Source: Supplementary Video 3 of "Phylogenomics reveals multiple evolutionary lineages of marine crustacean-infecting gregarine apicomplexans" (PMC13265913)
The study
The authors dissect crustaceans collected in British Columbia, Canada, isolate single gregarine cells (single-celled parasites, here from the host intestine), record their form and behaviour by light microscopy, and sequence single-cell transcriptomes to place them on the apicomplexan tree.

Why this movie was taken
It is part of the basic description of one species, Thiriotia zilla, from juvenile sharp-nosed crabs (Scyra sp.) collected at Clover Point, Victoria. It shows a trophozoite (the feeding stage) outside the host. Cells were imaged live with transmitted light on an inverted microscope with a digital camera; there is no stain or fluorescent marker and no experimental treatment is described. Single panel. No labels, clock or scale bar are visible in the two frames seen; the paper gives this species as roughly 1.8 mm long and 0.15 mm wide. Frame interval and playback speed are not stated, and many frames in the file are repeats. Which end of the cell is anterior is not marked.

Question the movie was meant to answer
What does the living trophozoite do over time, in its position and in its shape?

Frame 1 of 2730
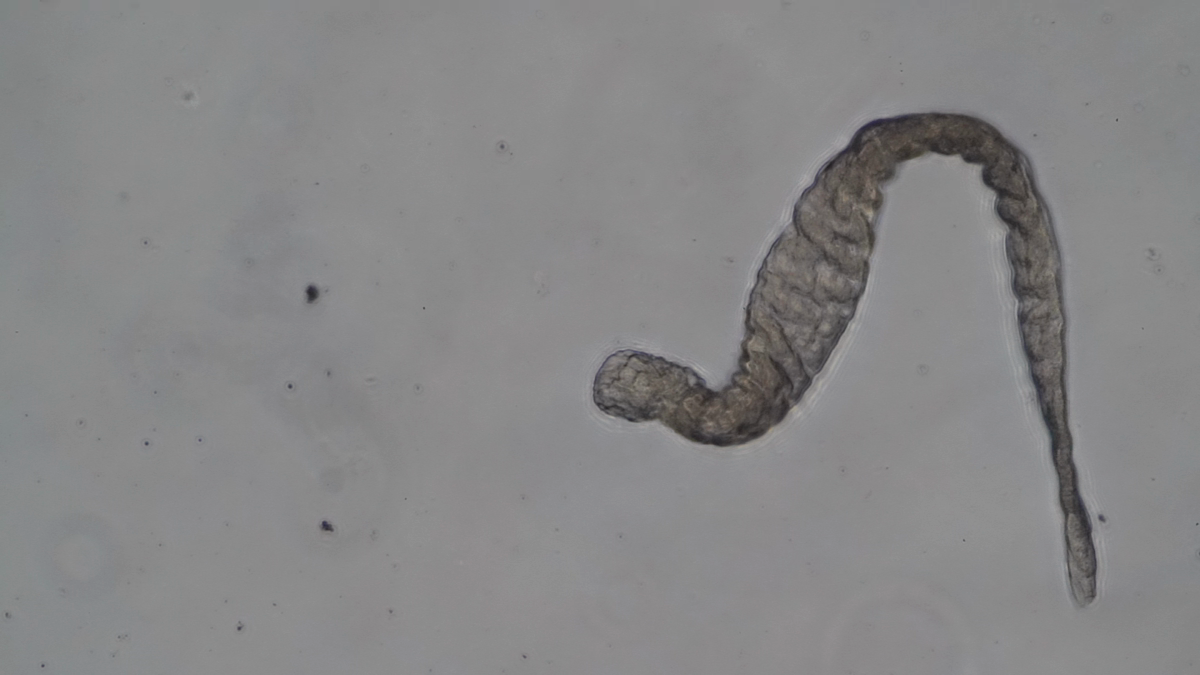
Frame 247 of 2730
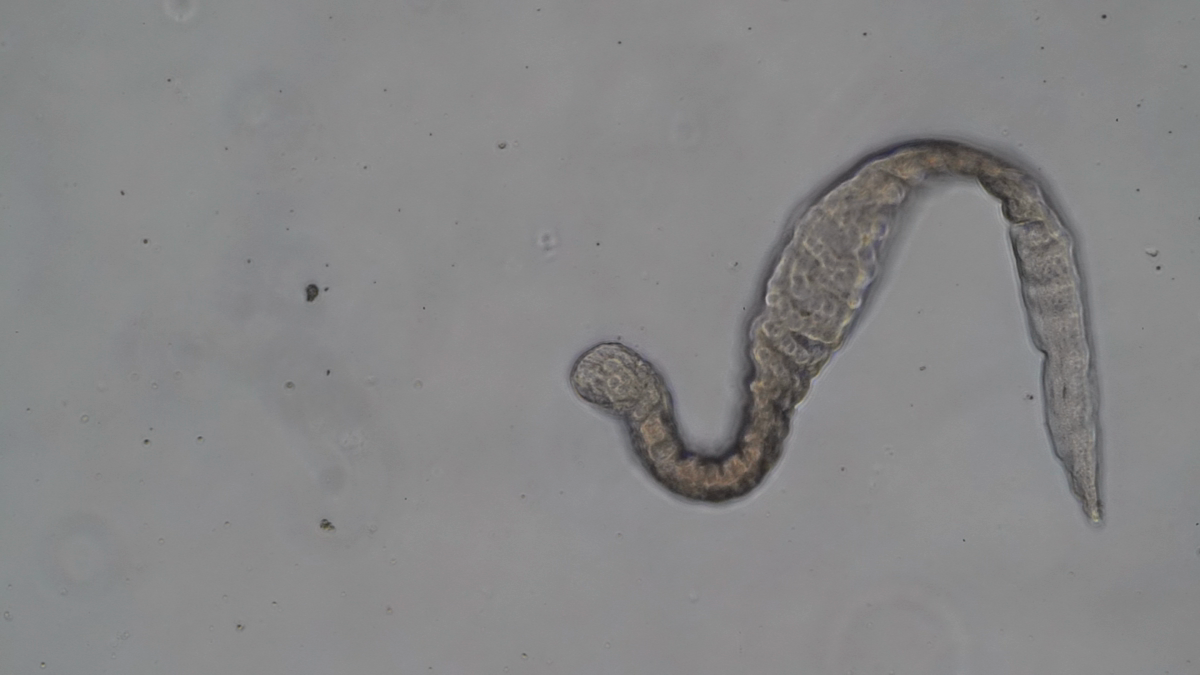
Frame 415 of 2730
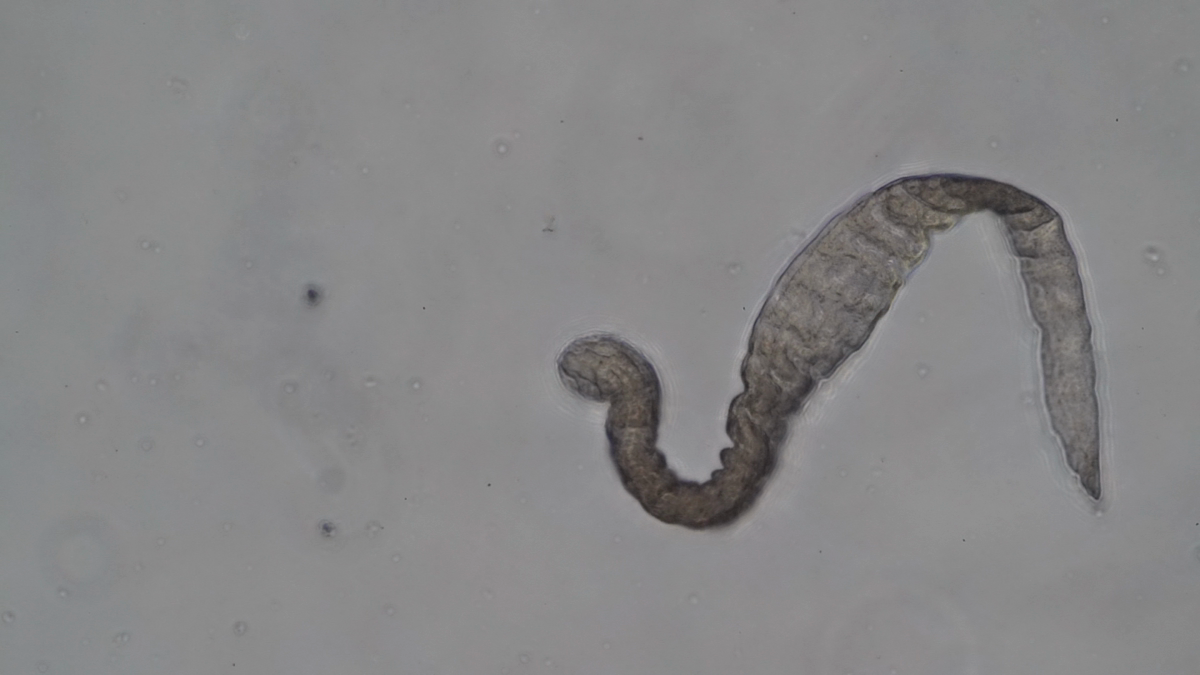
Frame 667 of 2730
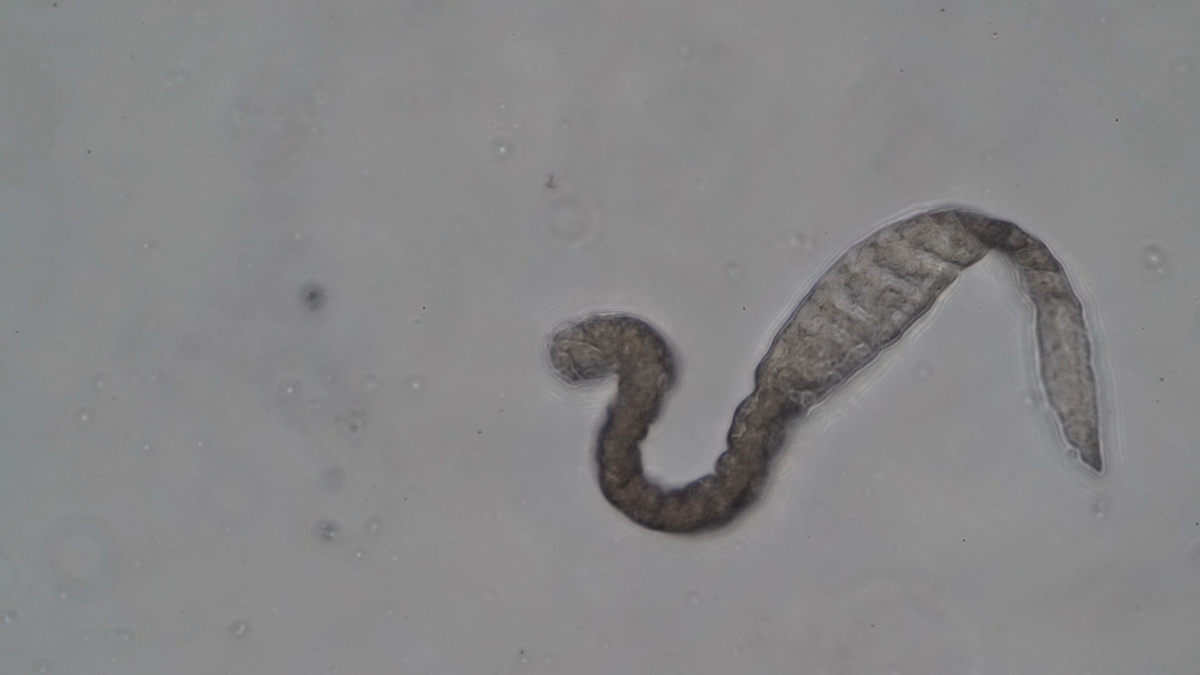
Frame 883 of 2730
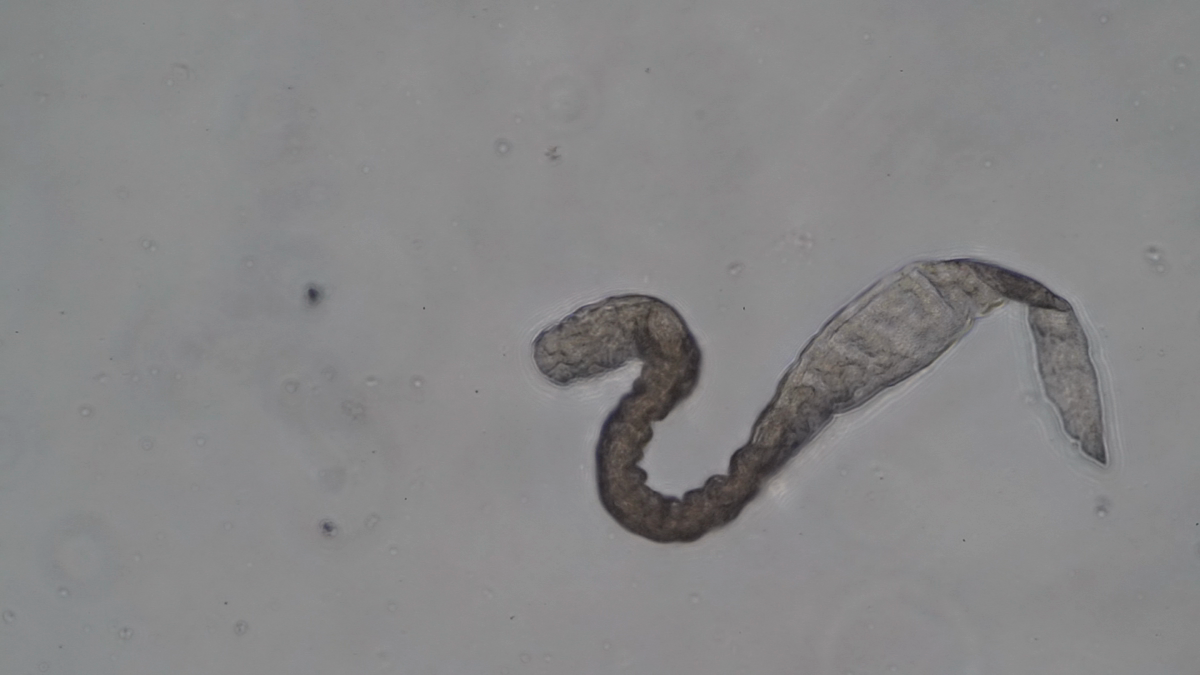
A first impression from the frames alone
The rear is pulled straight while the front is buckled, placing net thrust in the middle of the cell. Seen: the upper rear bend sinks and disappears by about 1401, and the later rear kink is also straightened (2089-2431). The front meanwhile hooks, arches and curls more and more. The U persists while in the front half and straightens once it lies further back (1537-1681). Inference: the rear behaves as if under tension and the front as if under compression, so the place where one changes to the other marks where thrust outweighs drag. This would be a simple mechanical map of where gliding force arises in an unlabelled cell.

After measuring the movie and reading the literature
Gregarine's middle glides faster than both ends
In one filmed millimetre-scale gut parasite, the middle of the body slid forward while the front tip barely moved and the tail mostly lagged, so bends grew in front and opened behind, but this does not show where along the body the gliding force is made.

First, what is missing. This is one cell in one movie; the other T. zilla movie was not available. No force was measured. The one direct test of towing, whether the rear opens faster when the middle moves faster, came out negative. Push, pull and thrust are therefore inferences.

What is seen is clear. The cell is a flat ribbon whose blunt left end is apical, by comparison with the labelled cells in Fig. 2. Bends travel backward along the body. In front they grow: the first U goes from 87 to about 160 degrees, and the next arch passes 200. Behind, the first bend opens from 143 to 98 degrees, then is lost as it nears the tail. Bent segments moved inward in only 2 of 26 blocks just behind the head, but in 13 of 15 and 8 of 8 near the tail.

The sliding speeds account for this. Surface in the middle moves forward at about 0.36 px per frame, near the head at 0.08 and near the tail at 0.11; texture and midline agree. The middle beats the head in 26 of 26 blocks and the tail in 25 of 26, though after frame 2300 the straight tail nearly keeps pace. From frame 2261 the apical tip stays put while the arch widens behind it.

Does this map where force arises? No. I fitted elastic chains to the real shapes. Uniform thrust with resisted ends fits slightly better than mid-body thrust in both windows tested (0.065 against 0.073, and 0.016 against 0.022 body lengths). Rear-half thrust and no thrust fit poorly. The models are imperfect: none of the best fits reproduces the steady opening of the rear bend or the backward travel of the speed maximum, so active bending may well be at work too. That maximum moves from 0.33 to 0.69 of body length with the inflection between bends; it is not a fixed place on the body. Around frames 1550-1850 the ribbon also rolls face-on, so part of the U's opening may be projection.

The authors describe bending, twisting and curling and suggest attachment at one part; I found no analysis of it there. The nearest known result is self-buckling of blocked, uniformly driven cyanobacteria. In sporozoites traction is largest at the rear. What is new is a speed and bend profile for one giant gregarine cell.

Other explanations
(a) Thrust concentrated mid-body (the reader's stronger meaning): ~8%. For: middle outruns both ends; s 0.2-0.7 thrust fits nearly as well and needs no extra tail drag (0.073 / 0.022). Against: uniform thrust fits slightly better in 2/2 windows; the speed maximum wanders with the bends.
(b) Active bending by the cell, alone or in addition: ~20%. For: the paper describes bending, twisting and curling; the passive chains miss the rear bend's steady opening; rear opening does not follow mid-body speed. Against: late arch growth happens behind a stationary tip while body feeds in. Untested.
(c) Passive elastic straightening with no thrust: ~2%. No-thrust chains fit no better than no motion early (0.178 v 0.171).
(d) Uniform thrust with no extra tail drag: disfavoured early (0.115 v 0.065), but a small tail drag is enough late (0.030 at none, 0.016 at 0.3).
(e) Rear-half thrust: disfavoured (0.169 / 0.064; outward motion along the whole body).
(f) Pure path following: rejected as the whole story; the rear bend moves about 260 px in the lab frame. It does explain the last loss of the bend off the tail.
(g) Ribbon roll and projection: contributes at about 1550-1850; the pattern survives leaving out blocks ~1501-1900.

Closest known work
Nearest: PMC11178357 (opened): gliding cyanobacteria blocked by an obstacle self-buckle, explained with UNIFORM tangential thrust and friction. Same: blocked front, body buckling behind. Differs: multicellular bacteria, known obstacle, no lagging tail. Left as new: the speed and bend profile for one T. zilla cell.
PMC12884444 (opened): sporozoite traction, largest at the rear and weakest at the front; more beads displaced in middle and rear. Measures force; tiny cells.
PMC9250747 (opened): Porospora, whole body follows the front's path; here bends move sideways.
PMC3849649 (opened): Gregarina gliding, front bending especially at barriers, actin involved; no axial force map in the passages read.
PMC3069048 (opened): Thiriotia pugettiae glides and curls into spirals and balls; description only.
PMC12056559 (not opened, abstract only): pinned driven filaments rotate or beat.

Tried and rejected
Stage drift (one grain, about 1 px, 1001-2001; first attempt failed on poor matches). Midline noise as the cause (patch matching agrees). Smoothing dependence. Towing test: rear opening against mid-body speed, no correlation, against a simple pull. Fixed thrust position: the speed maximum moves with the bends. Locating thrust by model: uniform, front-half and mid thrust are not usefully separated; only rear-half and no thrust stand out as poor. None of the best fits reproduces the steady rear opening or the maximum's travel to s 0.69. Frames after 2560 not measured; tail segmentation fails.

